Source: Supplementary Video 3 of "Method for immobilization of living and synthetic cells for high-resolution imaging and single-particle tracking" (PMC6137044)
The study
The authors coat coverslips with APTES and then glutaraldehyde, which can react with primary amines, and test how yeast, E. coli and synthetic lipid vesicles behave on this surface in different attaching solutions.

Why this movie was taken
It is the test with giant unilamellar vesicles (GUVs; no living cells), made of DPPC/DOPC/cholesterol (4:3:3), which separates into liquid-ordered and liquid-disordered phases, plus a little DOPE to supply amines. The GUVs were formed in 200 mM sucrose and diluted in the solution named on each panel: glucose (top left), NaCl (top right), sucrose (bottom left), sorbitol (bottom right); 200 mM for the sugars and sorbitol, 100 mM for NaCl. Red is membrane fluorescence, most likely Atto655-DOPE, used in the paper to probe the liquid-disordered phase. Unbound vesicles were not washed away. Confocal time-lapse; the methods give one image per second, but no clock or scale bar is printed. Vesicles are described as roughly 20 to 50 µm.

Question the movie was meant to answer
How do the vesicles, and the labelled regions of their membranes, behave over time in each solution?

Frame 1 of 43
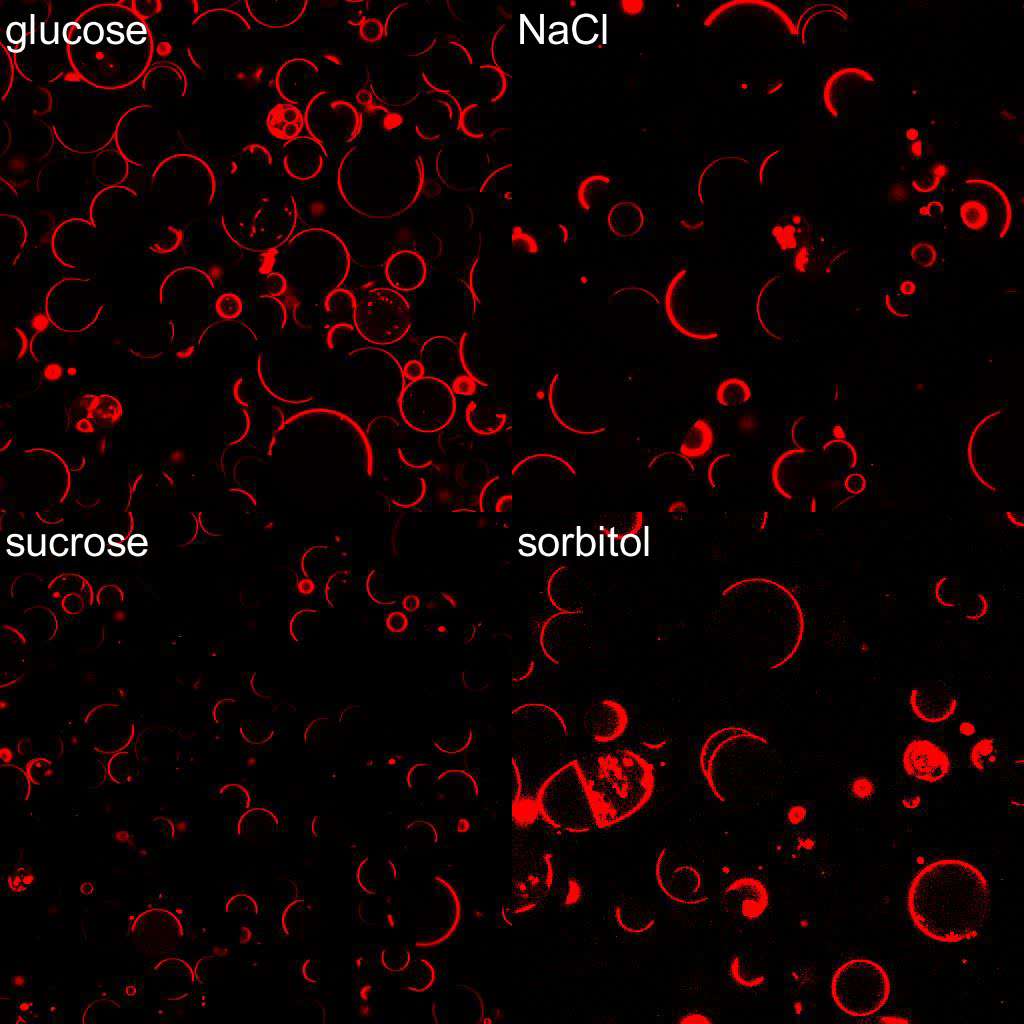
These are cell-free giant vesicles, each a lipid bilayer around a sucrose-filled interior. In this mixture, DPPC and cholesterol pack into a liquid-ordered phase, while DOPC enriches the liquid-disordered phase, where Atto655-DOPE is expected to collect. Both phases are fluid, and line tension at their boundary drives small domains to merge. DOPE amines could react with glutaraldehyde on the glass and anchor the vesicle. The outside solutions are roughly osmotically matched, but they differ in density and ionic strength: sucrose-filled vesicles should sink in glucose, sorbitol or NaCl, with little pull downward in sucrose. The test is whether vesicles stay put and whether their domains still move.

Phase separation is already well advanced in all four solutions. Most vesicles show one smooth labelled arc, the optical section through a large disordered cap, and the unlabelled rest of the outline is presumably ordered membrane. Complete rings may be unseparated vesicles or sections lying within a disordered region. Some vesicles enclose others, and in sorbitol two compartments share a flat wall, one of them packed with labelled membrane material. Vesicles are most crowded in glucose, perhaps through settling, although loading could differ. A single frame cannot show which are attached.

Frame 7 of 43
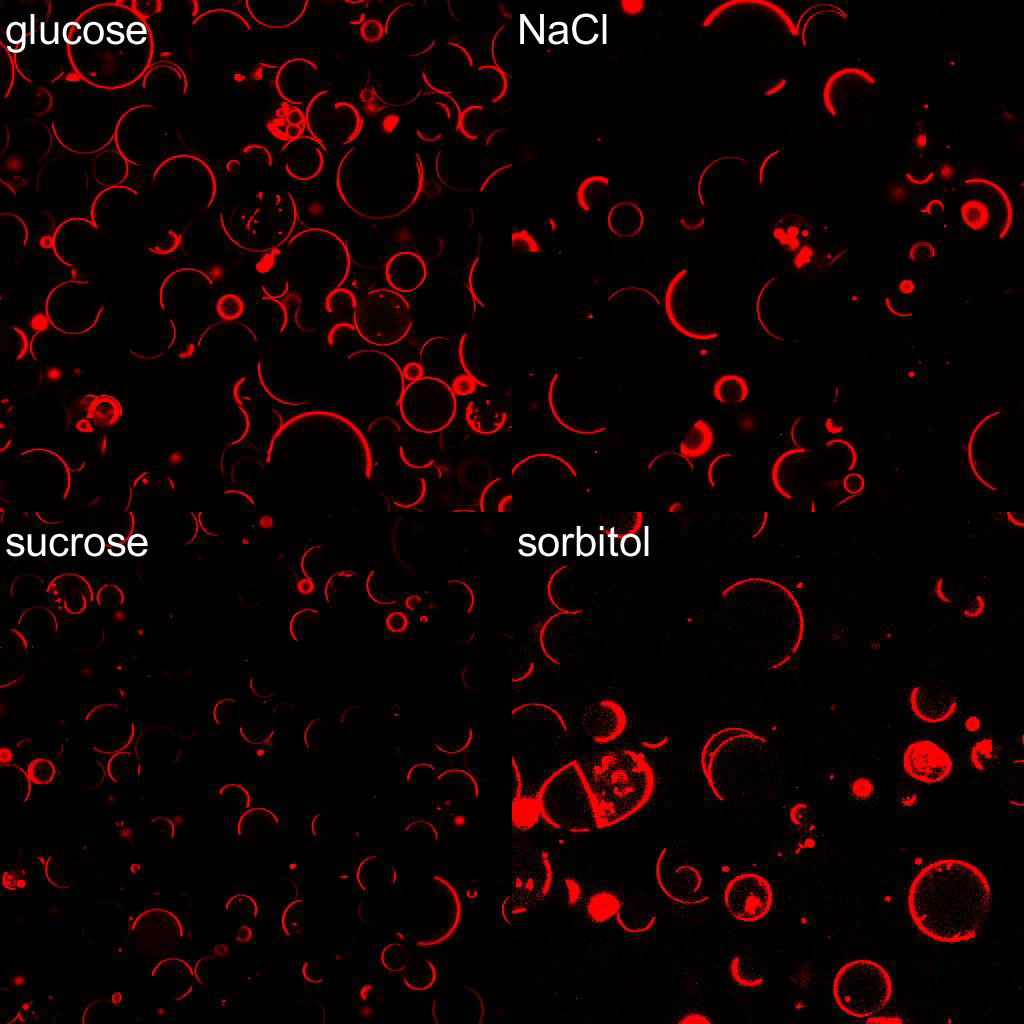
Most larger vesicles hold their place in all four solutions over these roughly six seconds, and their disordered caps keep facing the same way. Attachment through DOPE amines could explain this, but so could settled weight, crowding in glucose, or simply size: thermal motion should turn a free vesicle 20 µm wide by only a few degrees in this time. Sucrose helps a little, because small density difference pins vesicles there, yet several large arcs stay put.

Smaller vesicles and enclosed material are freer. Sucrose already gains new arcs in formerly empty places, so vesicles still arrive there too. In sorbitol, loose labelled membrane reshuffles inside one compartment while its flat wall stays still, and a bright body comes into focus beside a fixed crescent, probably an unbound vesicle or lipid aggregate.

Labelled outlines open and close in both directions. One vesicle each in sorbitol and sucrose goes from an open arc to a nearly complete ring, while one in NaCl does the reverse in place, from a nearly complete ring to an arc. Probably the vesicles tilted or their fluid caps slid, bringing more or less disordered membrane into the section; remixing of the phases is less likely. That supports reading some complete rings as sections through a disordered region.

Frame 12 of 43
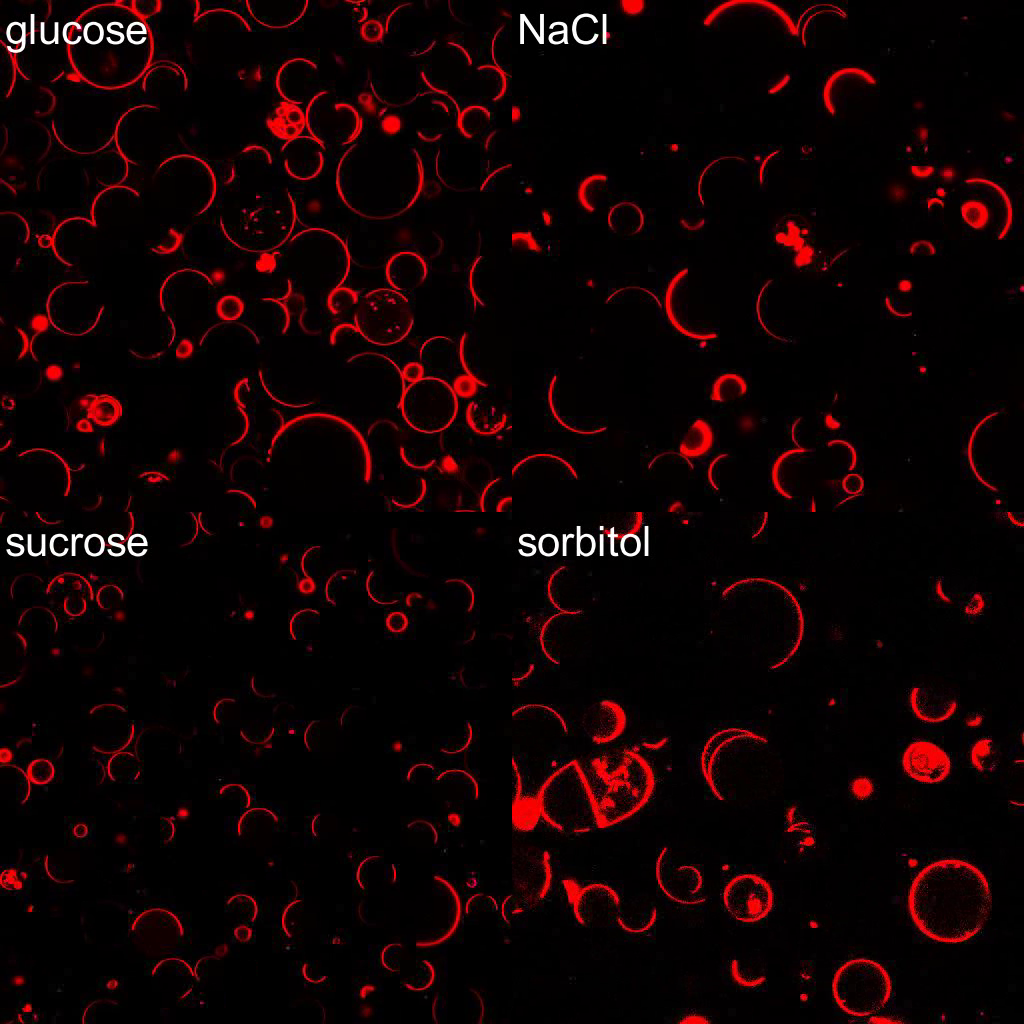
In sorbitol, the bright body beside the fixed crescent turns out to be a vesicle passing through the optical section, so the lipid-aggregate reading can be dropped. It goes from a filled disc to a small ring, then to a wider arc open on one side, over about three seconds, and then changes little. That sequence fits a section moving from a pole covered by disordered membrane toward the equator, where ordered membrane breaks the ring. Sinking is the likely cause, since its sucrose filling is denser than the sorbitol outside. Its slowing beside neighbouring vesicles suggests it has settled, but does not show that it has bonded to the glass.

In sucrose, one vesicle carries two separate disordered caps that are drawing together. Its upper cap slides along the outline until only about 30° of unlabelled, presumably ordered, membrane separates the nearer edges, while the vesicle itself stays still. Both phases must be fluid for this.

Most other large vesicles and caps again hold position and orientation. Small labelled bodies come and go between still arcs in sucrose, and puncta inside some glucose vesicles keep rearranging beneath still outer membranes.

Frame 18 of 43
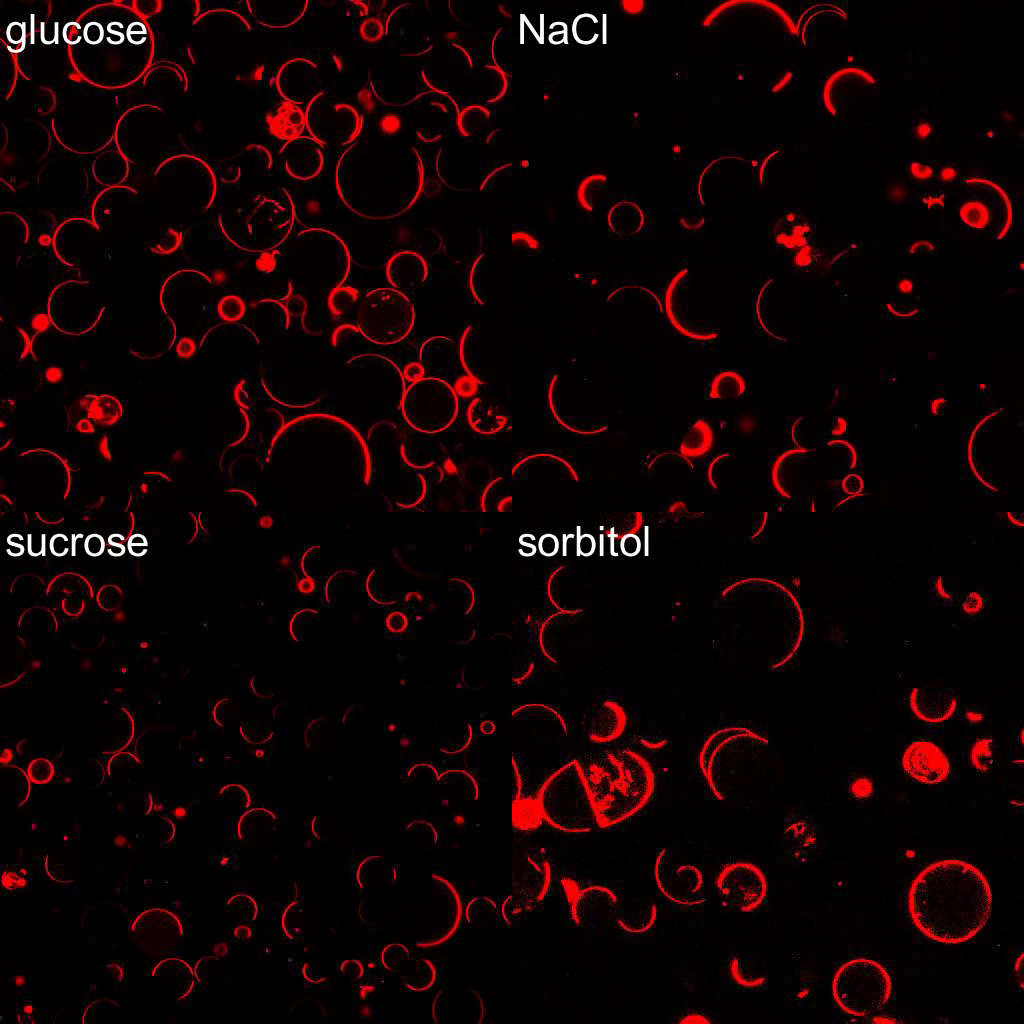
Two disordered caps merge in sucrose. The vesicle whose caps had been drawing together shows both in one frame and, a second later, one continuous arc across the closed gap. Its centre and size do not change, and the far ends of both arcs pull back, so the labelled outline shrinks from about 250° to about 170° over the next few seconds. Line tension would drive exactly this, shortening the boundary between the phases; in other giant vesicles domains also grow by collision and coalescence over seconds [PMC4197780]. A roll within that second could mimic it, but the caps were already closing on that side.

In sorbitol, one vesicle shows that keeping still for several seconds does not prove a firm bond. It holds its place as a nearly complete ring while its contents rearrange, then within about a second shifts by just over a quarter of its diameter as its ring opens into an arc. Its outline keeps the same width, so it probably rolled or slid sideways rather than changed depth. It may have been merely resting, or held at one weak point.

Most large vesicles keep position and cap direction in all four solutions. A small sucrose vesicle drifts in and stays about three seconds, too briefly to tell attachment from a pause, and the packed membrane in sorbitol keeps reshuffling.

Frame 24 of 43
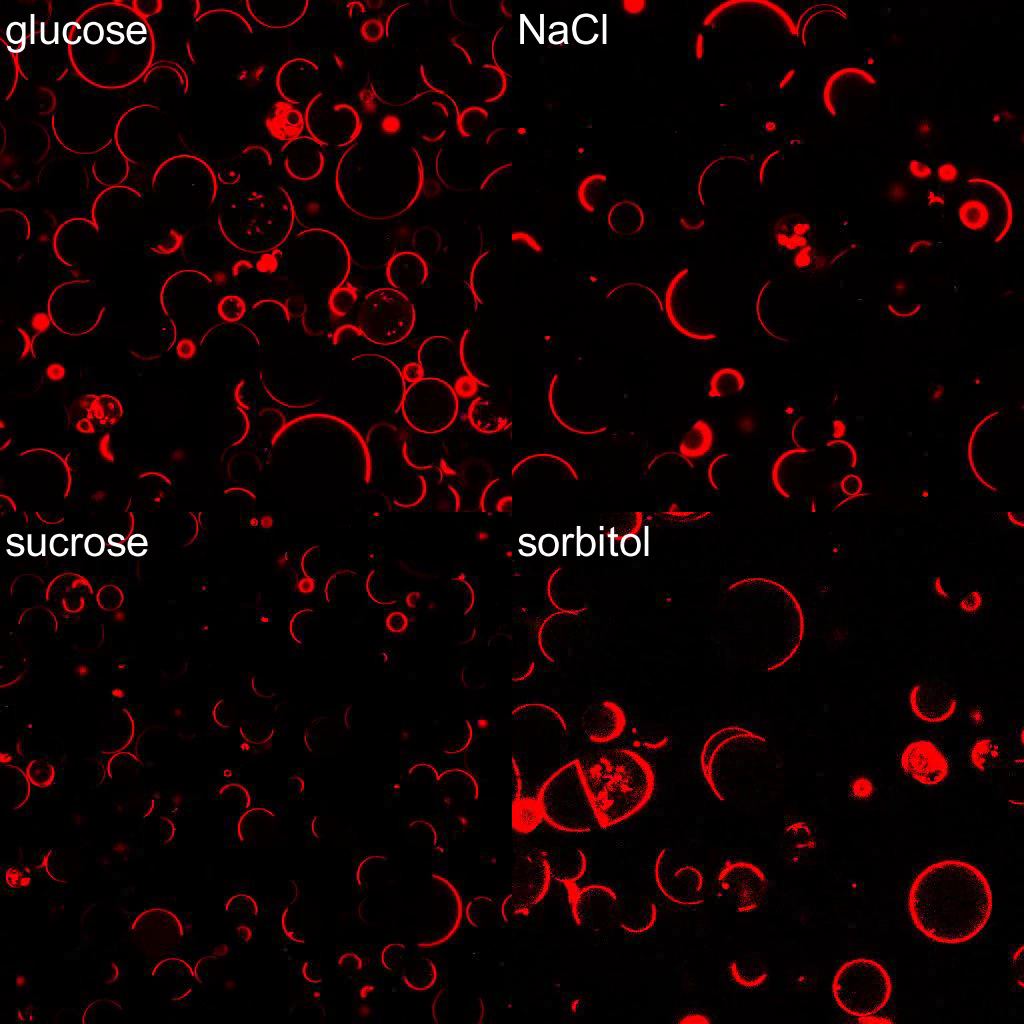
Over these six seconds, the sucrose vesicles show that a small vesicle's pause is not the same as attachment. One small, brightly labelled vesicle holds its place among the arcs for about four seconds, then dims and disappears while its neighbours stay put. It probably moved up or down out of the optical section, as a free vesicle with almost no density difference could. The larger arcs nearby keep their positions, which favours adhesion for them, though larger vesicles also diffuse more slowly. In sorbitol, another vesicle arrives and fills in as an arc above the earlier, settled newcomer.

In NaCl, a large capped vesicle now shows two short labelled patches besides its cap. One has been on its outline since the start and has slid about 20° along it; the other appears in this interval, roughly 25° beyond the opposite edge of the cap. The cap and the vesicle stay put, so the patches move over the membrane. They could be small disordered domains drifting in the ordered phase and not yet merged, or small vesicles gliding on the surface.

Enclosed contents remain mobile in glucose and sorbitol. In one glucose vesicle, internal strands give way to scattered puncta beneath a still outer membrane, probably because loose lipid or small vesicles turned and regrouped.

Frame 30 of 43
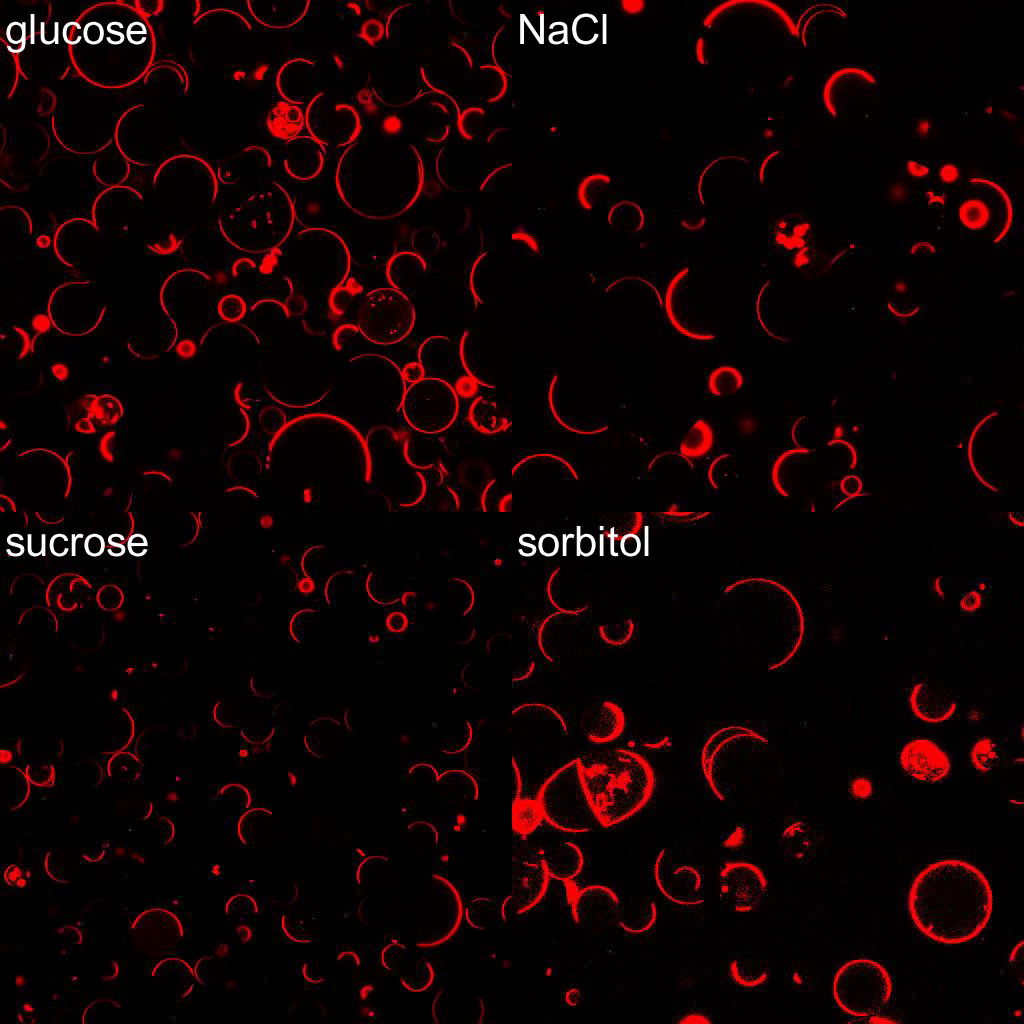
Unbound vesicles are still arriving in sorbitol about half a minute into the recording, so settling is not finished. In an empty gap near two fixed arcs, a vesicle goes from a faint blur to a small thick ring, then to a wider, cup-shaped arc, within about two seconds. This repeats the earlier passage from a labelled pole toward the equator and again fits a sucrose-filled vesicle sinking through the section. Another bright body comes into focus lower in the same panel, but its identity is unclear.

In NaCl, one patch on the large capped vesicle slides farther from the cap, while the other thins and all but leaves the section. Both have moved the same way round a vesicle whose cap is fixed, as domains carried by flow or drift within the membrane would.

Not every large vesicle is held. One in NaCl glides by about a tenth of its diameter without changing width, so it moves sideways along the glass. In sucrose, a mid-sized vesicle stays nearly in place while its cap swings by some 30°, so the cap slides or the vesicle rolls on the spot. A small vesicle each in glucose and NaCl loses more of its labelled outline without moving. Most large caps remain still.

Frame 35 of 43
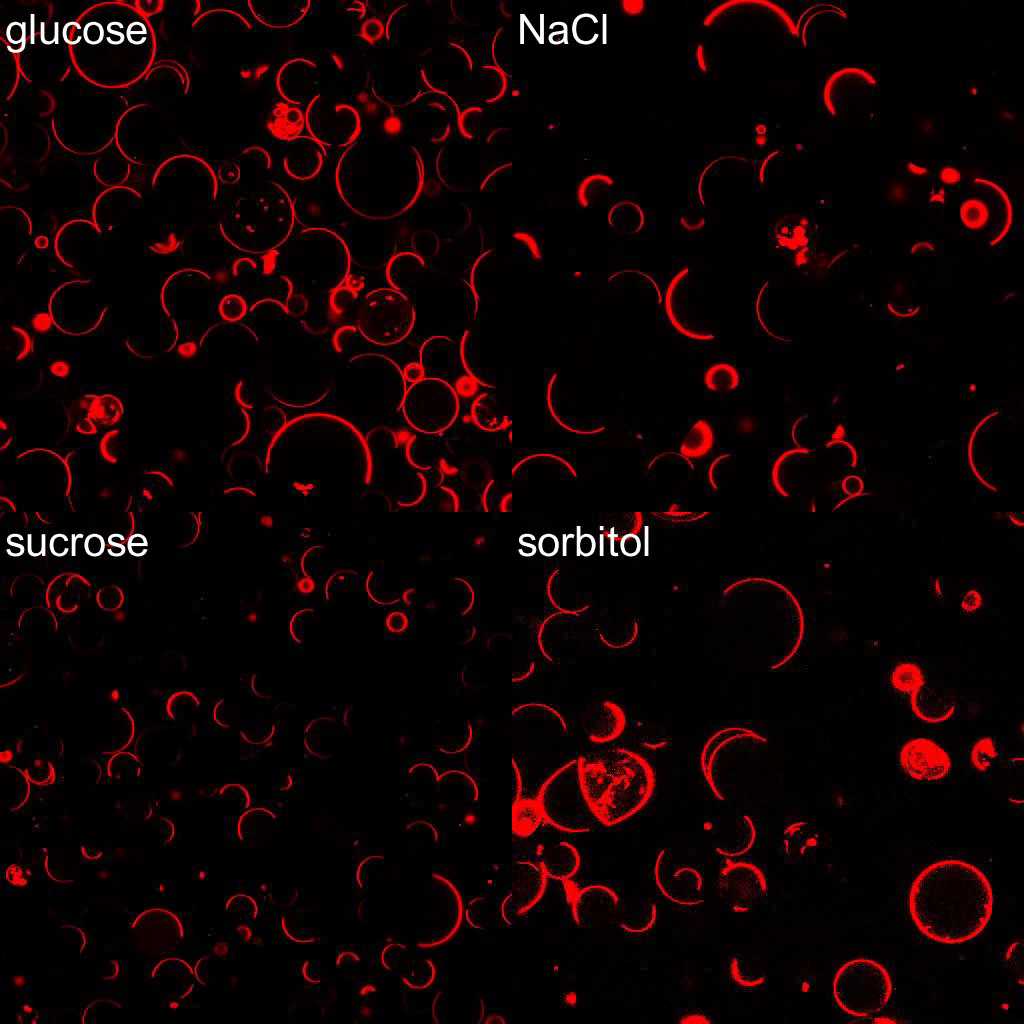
Sorbitol shows that even half a minute of stillness does not prove a lasting bond. A compact labelled body that had kept its place since the start, to within about a twentieth of its width, vanishes within one second. It may have come loose and left the section, or burst; the frames cannot decide.

Sorbitol's newcomers finish differently. The vesicle that arrived beside the two fixed arcs thins from a cup to an arc and stays, as if settled. Lower down, a labelled wedge opens into a progressively wider arc, another capped vesicle passing through the section, and a separate disc brightens beside a fixed arc further up. Sucrose has a similar arrival: a disc becomes a ring and then a wider arc within about two seconds. Thermal diffusion is probably too slow for that, so flow or a slight density mismatch may carry it. The ring-to-arc sequence alone therefore does not prove density-driven sinking in sorbitol.

The flat wall of sorbitol's packed compartment now bows visibly toward its neighbour, to about 6% of its length. The packed side may be gaining pressure relative to the other, or losing an adhesion that had kept the wall flat.

In NaCl, the remaining patch slides on, still separate from its cap, and the gliding vesicle keeps going. Most large vesicles and caps stay put.

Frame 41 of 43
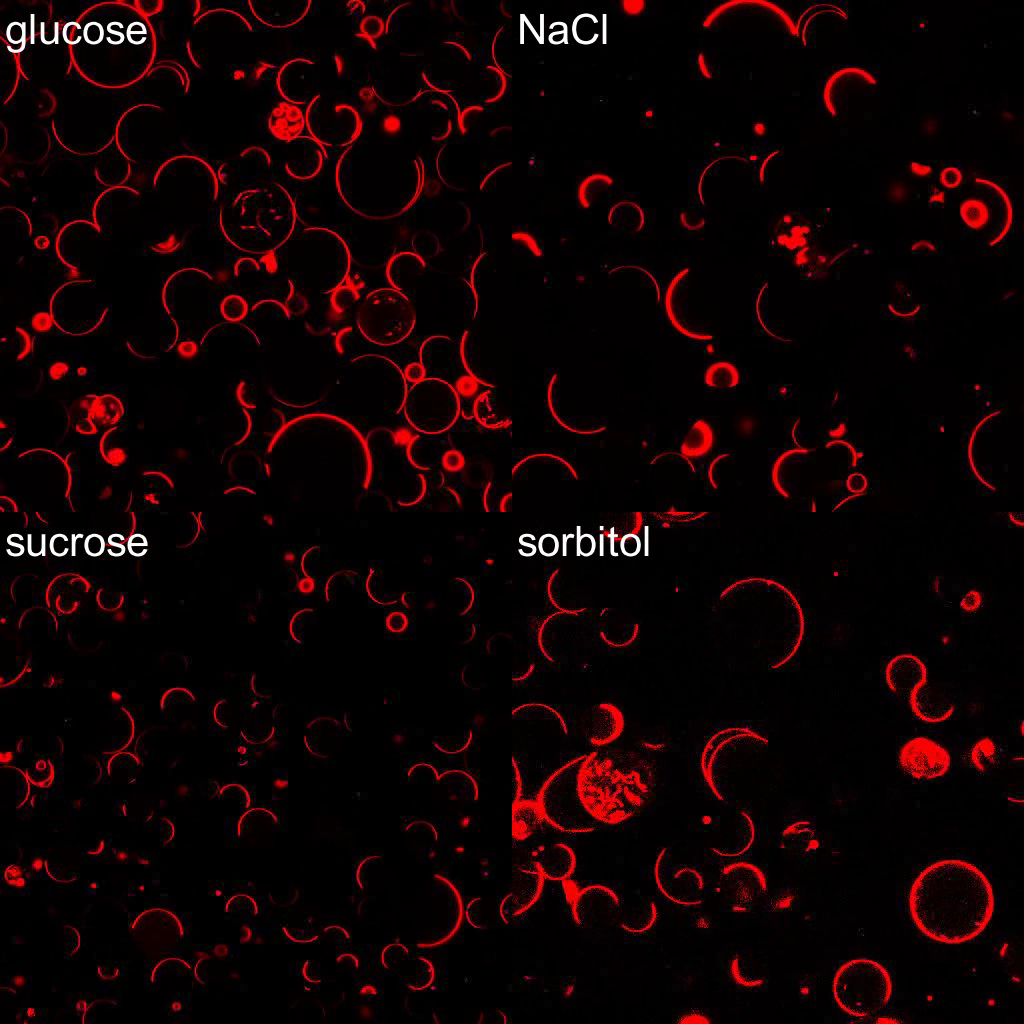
The packed compartment in sorbitol keeps changing shape, and does so steadily rather than in one jump. Its wall bows farther toward its neighbour, from about 6% to over 10% of its length in six seconds, its pointed lower corner rounds off, and its contents churn throughout. In the latest second, its sharp outer rim gives way to a blurred edge around coiled labelled membrane. A pressure difference between the two compartments, or loss of adhesion at the wall, could make it round up; a slow roll could also change the section, and the blurred rim suggests some tilt. Rupture is possible, but its contents have not visibly spilled out.

Nearby, the brightening disc became a ring within a second and now rests against the fixed arc, probably another newcomer settling. Late arrivals are not limited to sorbitol: in glucose, a blur beside a crescent sharpens into a bright disc. In NaCl, a disc that had already sat in place for many seconds opens into a ring, so it is changing depth or orientation rather than arriving.

In one glucose vesicle, puncta again form strands, so that regrouping is reversible. The NaCl patch has slid farther from its cap and remains unmerged. Most large caps still hold position and direction, though the swinging cap in sucrose continues to turn.

